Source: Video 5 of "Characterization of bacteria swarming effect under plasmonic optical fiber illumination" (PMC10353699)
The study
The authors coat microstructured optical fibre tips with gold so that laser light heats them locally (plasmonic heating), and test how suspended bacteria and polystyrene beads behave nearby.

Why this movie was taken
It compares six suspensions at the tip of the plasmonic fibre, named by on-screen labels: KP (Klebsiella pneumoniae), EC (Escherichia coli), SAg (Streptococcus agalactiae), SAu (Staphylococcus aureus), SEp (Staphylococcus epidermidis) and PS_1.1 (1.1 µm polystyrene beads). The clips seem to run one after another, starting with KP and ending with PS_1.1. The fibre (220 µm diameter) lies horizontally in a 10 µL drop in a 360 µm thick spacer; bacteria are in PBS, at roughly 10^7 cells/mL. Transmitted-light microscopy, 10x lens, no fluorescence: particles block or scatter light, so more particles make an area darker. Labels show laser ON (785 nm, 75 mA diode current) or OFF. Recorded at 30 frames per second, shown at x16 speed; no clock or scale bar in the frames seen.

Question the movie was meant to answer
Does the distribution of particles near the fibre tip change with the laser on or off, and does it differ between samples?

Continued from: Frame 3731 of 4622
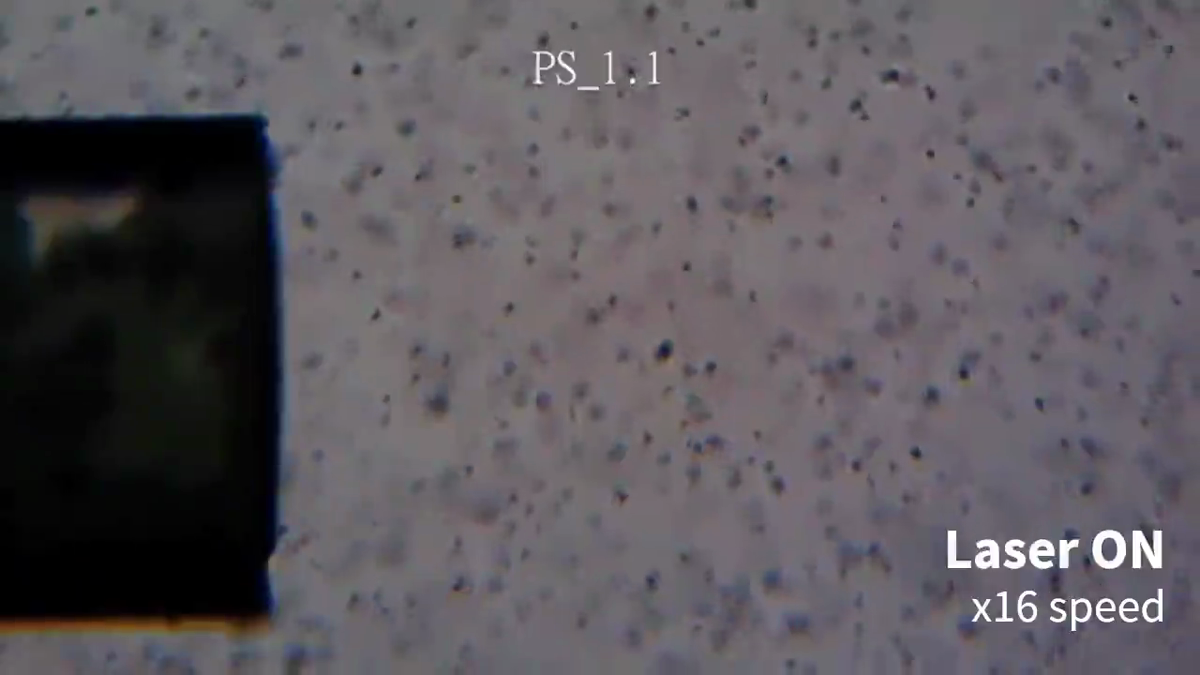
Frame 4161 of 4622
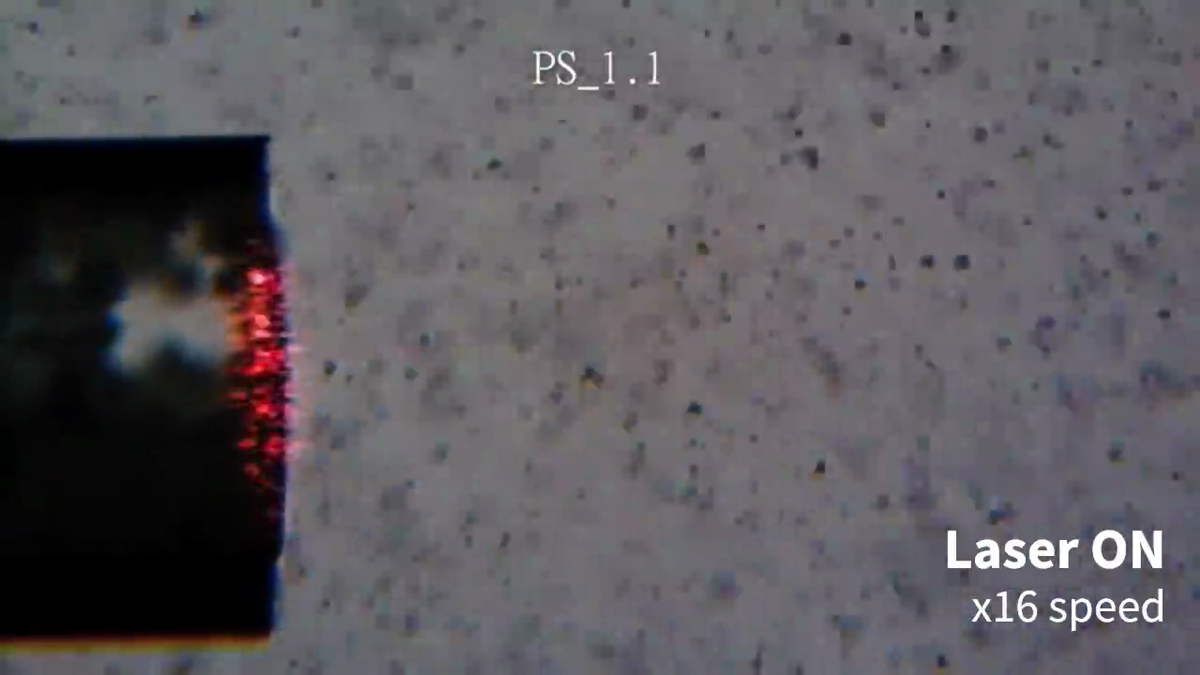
Heating does not gather the polystyrene beads. The gold face is lit within about 4 s of real time, yet over nearly 4 min of heating, longer than the 3 min that sufficed for four bacterial samples, no cloud forms and no cell-free dome like that of *S. epidermidis* opens. Isolated beads still lie about 15-25 µm from the face, and the narrow glow would not hide a band further out.

The beads are being carried: their pattern is almost wholly replaced every 4 s, as completely as in any bacterial sample under heating. Elsewhere in the same study, tracked 1.1 µm beads travel toward a heated plasmonic tip and then turn aside before reaching it. So flow probably delivers beads here too, and what is missing is retention. Many look softer and paler, probably from motion and focus, so the apparent thinning need not be loss.

Being about 1 µm across is therefore not enough for collection. Bacteria and beads differ in surface charge, softness and density, which could alter thermophoresis and settling; this needs no active response by the cells. A lower bead number, a different suspending liquid or weaker heating could also explain it. The fibre shifts sideways by about 10 µm and a pale region inside it creeps toward the tip, so heating conditions may not be constant.

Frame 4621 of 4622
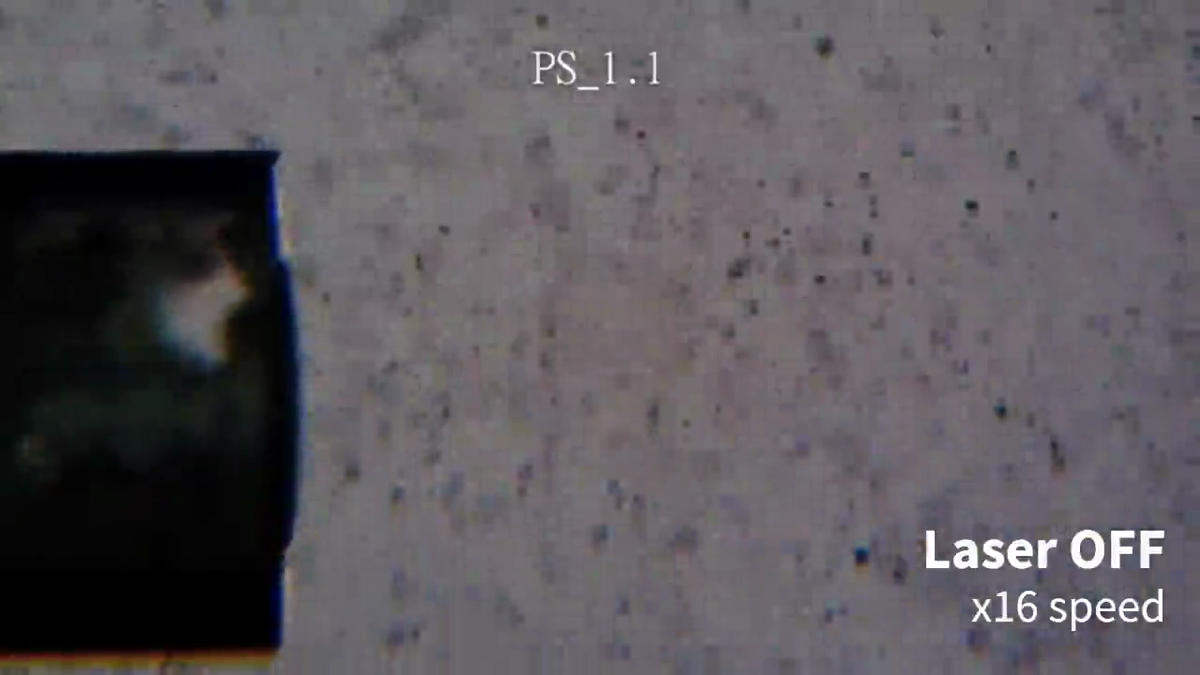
The polystyrene beads give no sign of having been trapped, even after about 100 s more heating, which brings the total to about 5.5 min. Once the glow goes, the uncovered water holds scattered beads, some about 15-25 µm from the face, with no compact mass or pale gap like those of *Klebsiella*, *E. coli* and the two staphylococci. Over more than 2 min without heat, no store of beads comes apart. Sharp beads become somewhat sparser, with a loose group about 200 µm from the face, too far off to look like tip collection. The beads still drift, probably by some 20-25 µm along the face, whereas settling should lower a single bead only about 4 µm in that time, so drift through focus is more likely than true loss.

The pale region inside the fibre keeps shrinking after heating stops, so it probably reflects slow filling or drying of channels rather than heating alone.

Bacterial size and heated water are thus not sufficient here. *S. agalactiae* also failed to gather, so the divide is not simply living versus inert; surface properties, particle number and heating strength remain unseparated.

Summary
The heated gold tip moves suspended cells by heat-driven flow: under the laser the pattern of particles is mostly replaced within about 4 s in five of the six samples, and it slows at once when the light goes (least completely in the beads). What holds cells just off the face is less clear: flow turning away at the tip, thermophoresis, or both. The cells need not respond actively. *Klebsiella* started evenly spread (frame 161), formed a cloud within about 8 s of real time that grew through 3 min of heating, then dispersed over about 3 min without heat (frames 511-861). *E. coli* formed a narrower band within about 12-25 s, separated from the face by a pale gap; it peaked early, lost about a quarter, and had partly loosened 3 min after heating (frames 881-1661). *S. agalactiae* formed no lasting cloud (frames 1661-2291). *S. aureus* formed a modest patch within about 10 s, whereas *S. epidermidis* built one gradually over 3 min; both faded slowly and left faint remnants (frames 2301-3721). Polystyrene beads stayed scattered through about 5.5 min of heating (frames 3731-4621). After heating, diffusion, settling and residual drift (almost none to about 0.2 µm/s, differing between drops) disperse the particles. Viability and growth were not shown.

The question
Partly answered. Distribution changes with heating in four samples: *Klebsiella* (161 against 511, reversing by 861), *E. coli* (881 against 1231, loosening by 1661), *S. aureus* (2301-2861, lingering at 3011) and *S. epidermidis* (3571-3721). *S. agalactiae* (1951) and beads (4621) show no clear gathering although both were being moved by flow, so samples differ in retention. The movie does not show why. Each sample appears in one drop, the tips differ in shape and focus, particle density varies, the bead fibre shifted by about 15 µm, and heating strength at each tip is unknown. *S. aureus* began with a faint patch. Laser labels sometimes disagree with the glow (161, 1951), so the glow is the better guide.

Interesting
1. The *E. coli* band stays narrow for about 5 s after heating (frames 1231-1241), so most collected cells are probably not swimming freely. Heat damage, preparation or a non-motile strain could explain this. Moderately sure; track cells before and after heating, with viability dyes and a non-flagellated mutant.

2. *S. agalactiae* fails to gather although both staphylococci do and its cells circulate under heating (frames 1941-1951); it shows bent threads roughly 10-20 µm long (frame 2291). Chain shape or capsule might alter retention. Low confidence, because focus and particle number differ; compare gently dispersed chains, single cells and capsule mutants at matched density and heating.

3. Beads about the size of a coccus are carried but not held, whereas staphylococci leave a pale gap and collect beyond it (frames 3571, 4161). Surface charge, softness or density may set the thermophoretic response. Earlier work on a plasmonic fibre inferred thermophoresis of *E. coli* toward the tip (PMC8367256), which does not readily explain a gap beside the face. Low to moderate confidence; test killed cells, surface-modified beads and mixed suspensions in the same PBS, while mapping flow and temperature.

